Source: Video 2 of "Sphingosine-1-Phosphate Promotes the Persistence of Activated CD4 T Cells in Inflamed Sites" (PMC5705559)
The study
The authors transfer activated CD4 T cells directly into the ear pinnae of mice, with or without acute inflammation, and use flow cytometry and intravital two-photon imaging to study which signals affect whether the cells stay in the tissue and how they behave there.

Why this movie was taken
It is the inflamed condition of a pair; the other movie shows a PBS-injected ear. A CD11c-YFP mouse received LPS in the ear; 24 h later, Th1-differentiated DsRed OT-II T cells were injected into the same site. The ear of the anaesthetised mouse was imaged about 6 h after transfer according to the video legend (the main text says 4-5 h). The specific antigen for OT-II cells is not present. Red: transferred OT-II T cells. Green: CD11c+ cells. Blue: collagen network, by second harmonic signal. Single view, 30 frames; the printed clock runs from 0 to about 30 min 41 s, so roughly 1 min per frame. Scale bar 50 µm.

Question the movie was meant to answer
How do the transferred T cells behave in LPS-injected ear tissue, including in relation to the CD11c+ cells around them?

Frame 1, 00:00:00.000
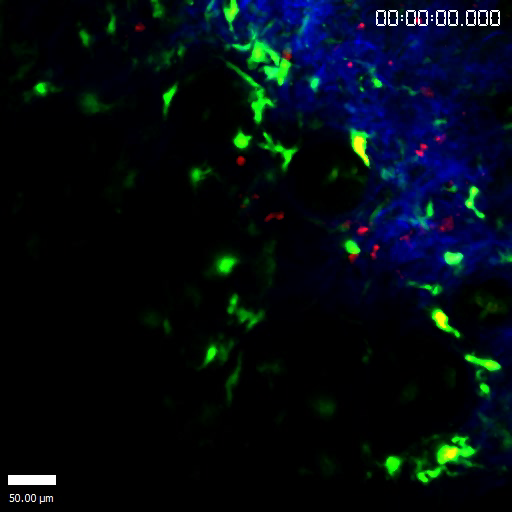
The Th1 cells here are effector OT-II T cells placed directly into ear dermis, so they have skipped the blood vessel step and must respond to the tissue itself. Around them lie the collagen meshwork, which they crawl through, and CD11c+ cells, mostly dendritic cells and possibly some macrophages. LPS, given about 30 h earlier, acts through TLR4; in other work this makes resident and recruited cells release cytokines and chemokines that can alter T-cell speed and positioning. Without ovalbumin, OT-II cells should receive no cognate stop signal, so the movie tests what inflammation alone does to their migration and their contacts with CD11c+ cells.

At the start, DsRed T cells are scattered singly or in small groups, mostly in or beside the collagen-rich dermis. Some are compact and round, while one is stretched over about 20 µm, a shape that suggests crawling but cannot prove it in a still. CD11c+ cells are abundant, some branched and others rounded, and several line a dark, collagen-free round structure, probably a hair follicle. One T cell abuts a rounded CD11c+ cell below this follicle, and a second is pressed against the tip of a large bright CD11c+ cell at the collagen edge above it, but most touch none. The overlapping signal inside the brightest CD11c+ cells may be spectral bleed-through or autofluorescence, so it is not evidence of engulfed T cells.

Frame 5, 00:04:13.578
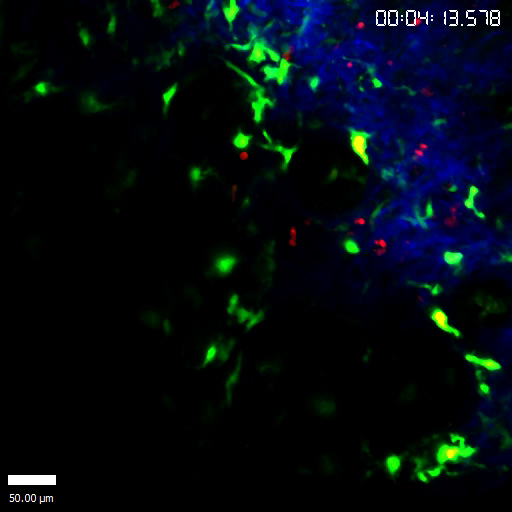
Some of the Th1 cells are crawling through the inflamed dermis, while the CD11c+ cells keep their positions. The stretched T cell below the presumed follicle moves about 28 µm in roughly 4 min (about 7 µm/min in the image plane), bunches up, then re-extends almost at right angles to its original axis, confirming that its shape reflected crawling. Such turning fits amoeboid migration, probably driven by actin at the front and myosin contraction at the rear. Another T cell at the upper tissue edge goes faster and straighter (about 10 µm/min), overlapping a CD11c+ cell for 1-2 min and sliding on past it.

The T cell touching the rounded CD11c+ cell leaves within about 2 min and joins neighbouring T cells, a brief contact as expected without cognate antigen. Contact times differ, however: the T cell pressed against the large CD11c+ cell at the collagen edge has not left after 4 min, so adhesion or confinement can hold a T cell there without cognate antigen. Motility is uneven too: several compact T cells within the collagen barely move. They may be confined, held by adhesion or less viable; because no antigen is present, their arrest alone does not indicate TCR signalling.

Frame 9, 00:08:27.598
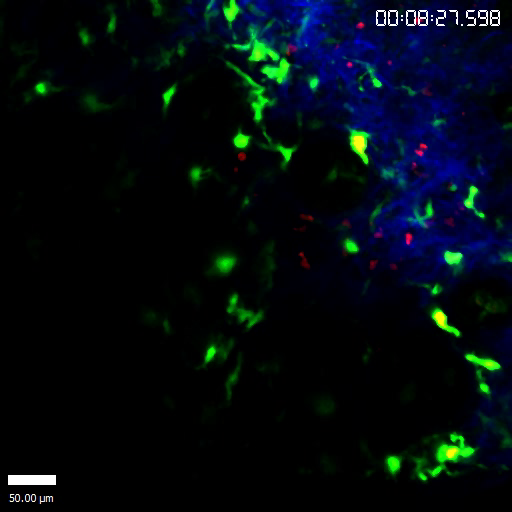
The T cells below the presumed follicle keep crawling and continually regroup, as expected for effector cells searching without a cognate stop signal. The turning T cell covers another 28 µm or so away from the follicle (about 7 µm/min), alternating between stretched, two-lobed and branched forms. Another moves along the follicle's lower border at about 11 µm/min over the first 3 min, crossing a faint CD11c+ cell without stopping and clearing the rounded one by several µm; the tissue boundary may be guiding it. The T-cell group in the nearby collagen separates, with one member entering denser collagen as another moves away, so that grouping was transient rather than stable adhesion.

The T cell pressed against the large CD11c+ cell at the collagen edge lets go at about 6-7 min and shifts only some 7 µm, so even this longer contact was not permanent. An elongated T cell farther out shrinks and fades within about 3 min, more likely by leaving the imaged depth than by dying. Meanwhile, the T cell pair in the collagen and a round T cell close to a CD11c+ cell scarcely move. Proximity alone cannot show that this CD11c+ cell is holding it, since T cells away from CD11c+ cells are equally still. The CD11c+ network remains in place, so T-cell movement is what makes and ends these encounters.

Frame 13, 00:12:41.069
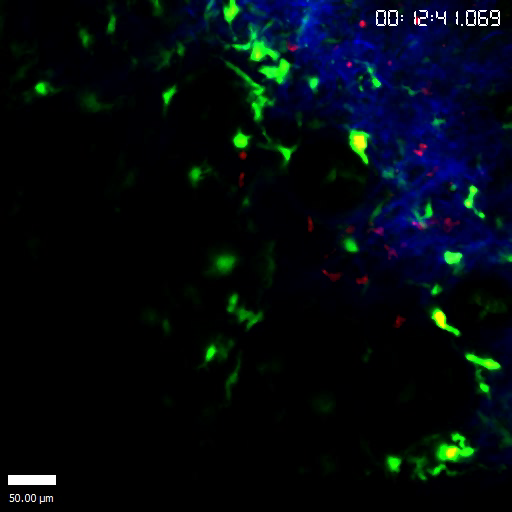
The Th1 cells keep searching the dermis at uneven speeds, while the CD11c+ network stays in place. The turning T cell has changed course again, crawling about 32 µm away from the presumed follicle and toward the collagen (about 8 µm/min). Under the follicle, another T cell swings its long axis from parallel to the border to pointing away, yet shifts only about 7 µm, so changing shape does not always bring displacement.

A faint T cell on the far side of the rounded CD11c+ cell stays about 2 min and is clear of it a minute later, another passing visit. A T cell in the collagen reaches the lower side of a branched CD11c+ cell about 3 min in and is still there a minute later; this could be scanning or chance overlap in depth. Beside the round T cell that stays near its CD11c+ neighbour, a second T cell comes into view, stretches and crawls away. That local tissue therefore permits migration, so the round cell's arrest probably reflects its own adhesion, state or viability. A further T cell emerges in the collagen-poor area, probably from another depth, and moves toward the collagen.

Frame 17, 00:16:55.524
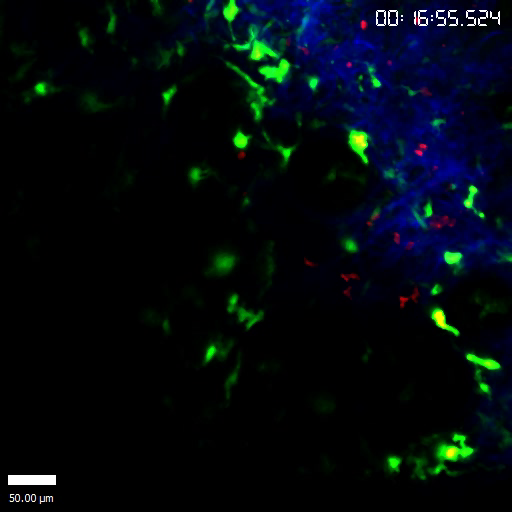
The Th1 cells make short-lived contacts, with CD11c+ cells and with one another, as expected of cells searching without a cognate stop signal. The T cell at the branched CD11c+ cell leaves within about 2 min and joins a neighbouring T-cell group in the collagen. Another, beside the rounded CD11c+ cell under the follicle, barely moves for 2 min, then crawls along the border to an elongated CD11c+ cell. The T cell that emerged in the collagen-poor area nears a tailed CD11c+ cell and turns back.

Migration is intermittent: one T cell heads away from the follicle at about 14 µm/min for 2 min, then slows to 5-6 µm/min. Another leaves the collagen at roughly 12 µm/min, so cells cross this boundary both ways. Two T cells converge and stay together about 3 min while reshaping, perhaps by chance or a shared attractant.

The branched CD11c+ cell changes shape without moving: one arm fades out while its body stays bright, so the cell is probably withdrawing a process, or that arm is tilting out of the imaged depth. The round T cell and the collagen pair remain arrested, while the migrant near the round cell fades, probably leaving the imaged depth.

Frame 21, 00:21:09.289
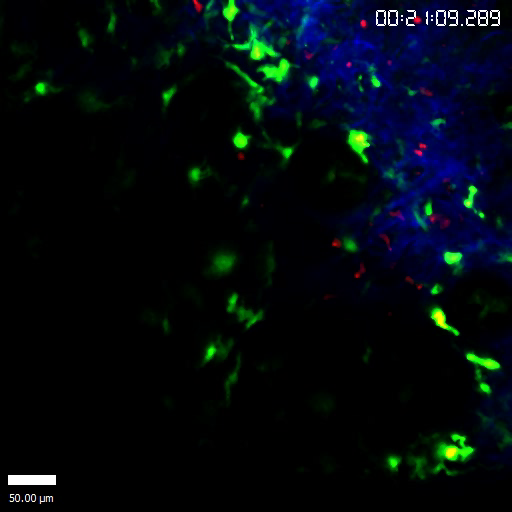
The Th1 cells alternate between pausing and migrating, so most encounters with CD11c+ cells are made and broken, though one now lasts longer. Below the presumed follicle, one T cell reshapes almost in place for about 2 min, then rounds up and travels about 29 µm in the next 2 min (about 14 µm/min), ending beside the rounded CD11c+ cell. Its path points at that cell, but one track cannot separate chemokine attraction from chance.

The T-cell group near the branched CD11c+ cell loosens, and one member settles at the foot of that cell's body, where it stays for the last 3 min. Adhesion or local chemokine could hold it without antigen; other work shows that chemokines themselves can arrest T cells (PMC5063845).

Other encounters dissolve. The T cell at the elongated CD11c+ cell leaves for the collagen within about 3 min. The two converged T cells separate, one edging toward the collagen, the other withdrawing and fading at about 5 µm/min. The pair farther out also splits, and a T cell, probably one of them, passes a small CD11c+ cell within 1–2 min.

The round T cell and the collagen pair have now been still for some 20 min in tissue where neighbours migrate, which favours a cell-specific or very local cause.

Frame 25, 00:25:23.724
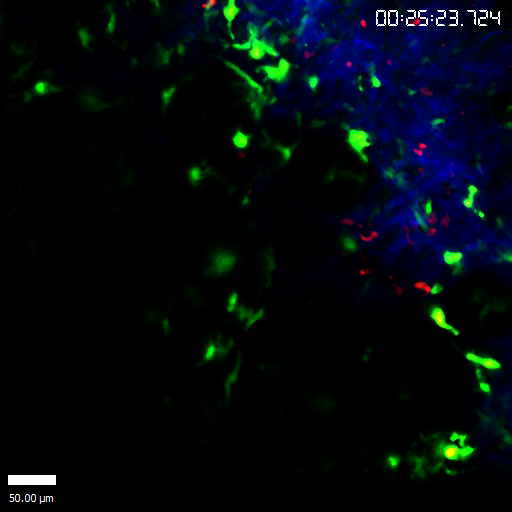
The Th1 cells continue to sample CD11c+ cells, mostly without arresting on them. The T cell that had run to the rounded CD11c+ cell below the presumed follicle spreads over its upper side, slides past at about 11 µm/min and is clear within about 3 min. Any attraction therefore did not become a lasting, synapse-like stop, fitting the absence of antigen. It then meets another T cell, probably arriving from the collagen; the two touch and reshape for 1–2 min, then begin to part, one bending into a crescent.

Two contacts last longer. The T cell at the foot of the branched CD11c+ cell stays there, now for about 7 min in all, and a T cell at the upper tissue edge lies along an elongated CD11c+ cell for about 3 min, still creeping. In inflamed ear lymphatics, DC-T cell contacts shorter than 10 min also predominate when few T cells meet cognate antigen (PMC6440485), so neither duration requires TCR recognition.

Farther from the follicle, a T cell brightens as it crawls toward a small CD11c+ cell, probably rising into the imaged depth. It slows from about 16 to 8 µm/min and ends against this cell; contact may be slowing it, but vertical movement could also contribute. The collagen pair remains arrested; the round T cell is still in place but much fainter, probably slipping out of the imaged depth.

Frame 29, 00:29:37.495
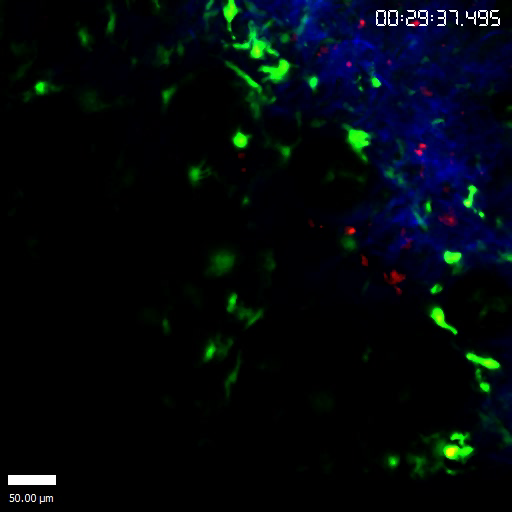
The Th1 cells again break off encounters with CD11c+ cells instead of arresting. The T cell that had slowed against the small CD11c+ cell is clear of it within about a minute, crawling away at roughly 13 µm/min, so any slowing by contact was brief. Over the next 3 min it slows and puts out branches where a T cell stretching in from the follicle side and a dimmer one meet it, possibly through a shared local cue or chance. The T cell at the foot of the branched CD11c+ cell moves off and joins its neighbours, and the one lying along the elongated CD11c+ cell at the upper edge slides out of the field after about 4-5 min together, so the longer contacts end too.

The two T cells that had touched below the presumed follicle separate fully. One follows the lower border away from the collagen at about 10 µm/min and fades, probably leaving the imaged depth. The crescent-shaped one reshapes almost in place for about 2 min, then moves at about 10 µm/min to the rounded CD11c+ cell's upper side. On that cell's far side another T cell comes into view, lingers beside it for about 2 min and draws away. This CD11c+ cell is thus visited repeatedly; a chemokine or the border path could explain that, and the latest contact is too new to judge.

The collagen pair remains arrested, and the CD11c+ network holds its positions.

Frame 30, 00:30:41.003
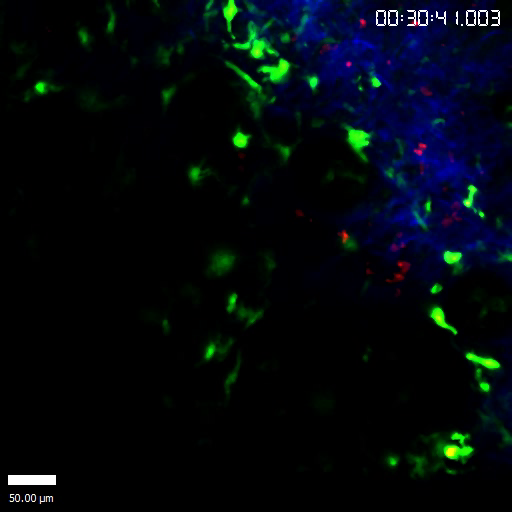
The Th1 cells are still migrating and reshaping as the recording ends, so they have not settled onto the CD11c+ network. The T cell that had just reached the rounded CD11c+ cell below the presumed follicle becomes lobed and slides about 9 µm along its upper side. It keeps touching or overlapping that cell, which looks more like scanning than a fixed synapse, though one more minute cannot show how long it will stay.

The dim T cell ahead of it remains visible and covers about 16 µm along the follicle's lower border, so its earlier fading was not a complete exit from the imaged depth. The T-cell cluster farther out loosens into two main bodies, one displaced toward the collagen; these are probably two of the cells that had met, now parting. A T cell within the collagen spreads into several lobes. The collagen pair stays arrested.

Over 30 min, the LPS-treated dermis without cognate antigen thus allows intermittent migration and contacts that mostly last a few minutes, the longest about 7 min among the T cells that moved on. Whether LPS causes this behaviour requires comparison with the PBS condition.

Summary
Th1 cells placed directly in LPS-inflamed ear dermis search the tissue by crawling, while CD11c+ cells form an almost stationary population around them. From 0 to 8.5 min, T cells below the presumed follicle stretch, bunch up and turn at about 7-11 µm/min, probably by amoeboid, actomyosin-driven migration. One T cell leaves a rounded CD11c+ cell within about 2 min; another stays against a large CD11c+ cell for 6-7 min before letting go. From 8.5 to 17 min, T cells cross the collagen border both ways and briefly join one another. From 17 to 25 min, pauses alternate with runs of about 14-17 µm/min, one ending at the rounded CD11c+ cell, which that T cell then slides past within about 3 min, while another T cell stays at a branched CD11c+ cell for about 7 min. From 25 min to the end, that contact breaks and another T cell reaches the rounded CD11c+ cell and is still sliding along it at 30:41. Throughout, a minority, including a pair in the collagen, stay arrested. Contacts of minutes fit the absence of cognate antigen: in ear lymphatics, antigen-bearing DCs hold most specific T-cell contacts for over 30 min (PMC6440485).

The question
In this LPS-injected ear, many transferred T cells migrate intermittently, with frequent turns and shape changes, while others stay put. Most followed contacts between migrating T cells and CD11c+ cells end within about 1-3 min, and a few last 4-7 min before breaking. The T cells bring these contacts about, since CD11c+ cells hold their positions. There is no accumulation around them: about 18% of T-cell outlines touch a CD11c+ cell, against 20% when the same outlines are shifted at random nearby. The frames at 0, 8:27, 16:55, 25:23 and 30:41 show this, with the intermediate frames supporting contact times. The movie answers the question partly: it describes behaviour in one field, overlap in the image is not proof of contact, and cells leave the imaged depth. In the companion PBS movie, the few bright T cells stay within about 2 µm for 26 min, consistent with LPS permitting migration, but one field each without pooled tracks cannot prove it.

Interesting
1. Arrested and migrating T cells coexist. The collagen pair barely moves for 30 min, and the round T cell stays beside its CD11c+ neighbour but dims. This could reflect adhesion, confinement or poor viability. The arrest is clear, its cause is not. In inflamed dermis, Th1 crawling needs matrix-binding integrins and fibronectin (PMC7393769), so local matrix is a candidate. Test with a viability dye, calcium reporter and integrin blockade.

2. T cells repeatedly visit the rounded CD11c+ cell below the follicle (0-1, about 8-11, 21-24, 26-29 and 29-31 min). It may release chemokine, or the border may funnel cells past it. Confidence is low: this is one site, and T cells overall are no closer to CD11c+ cells than chance. Compare pooled tracks with randomised CD11c+ positions, then block Gαi-coupled chemokine receptors with pertussis toxin.

3. CD11c+ cells remodel without relocating. The one on the follicle's collagen side shortens from about 39 to 23 µm and broadens, while its overlapping signal almost disappears, and the branched one loses an arm. This could be LPS-driven activation or sampling. A slow shift in depth could contribute: some CD11c+ cells fade to a third while neighbours keep 80-90%, and the collagen signal, which does not bleach as a dye does, falls too. Test with deeper z-stacks, a membrane reporter and PBS controls.

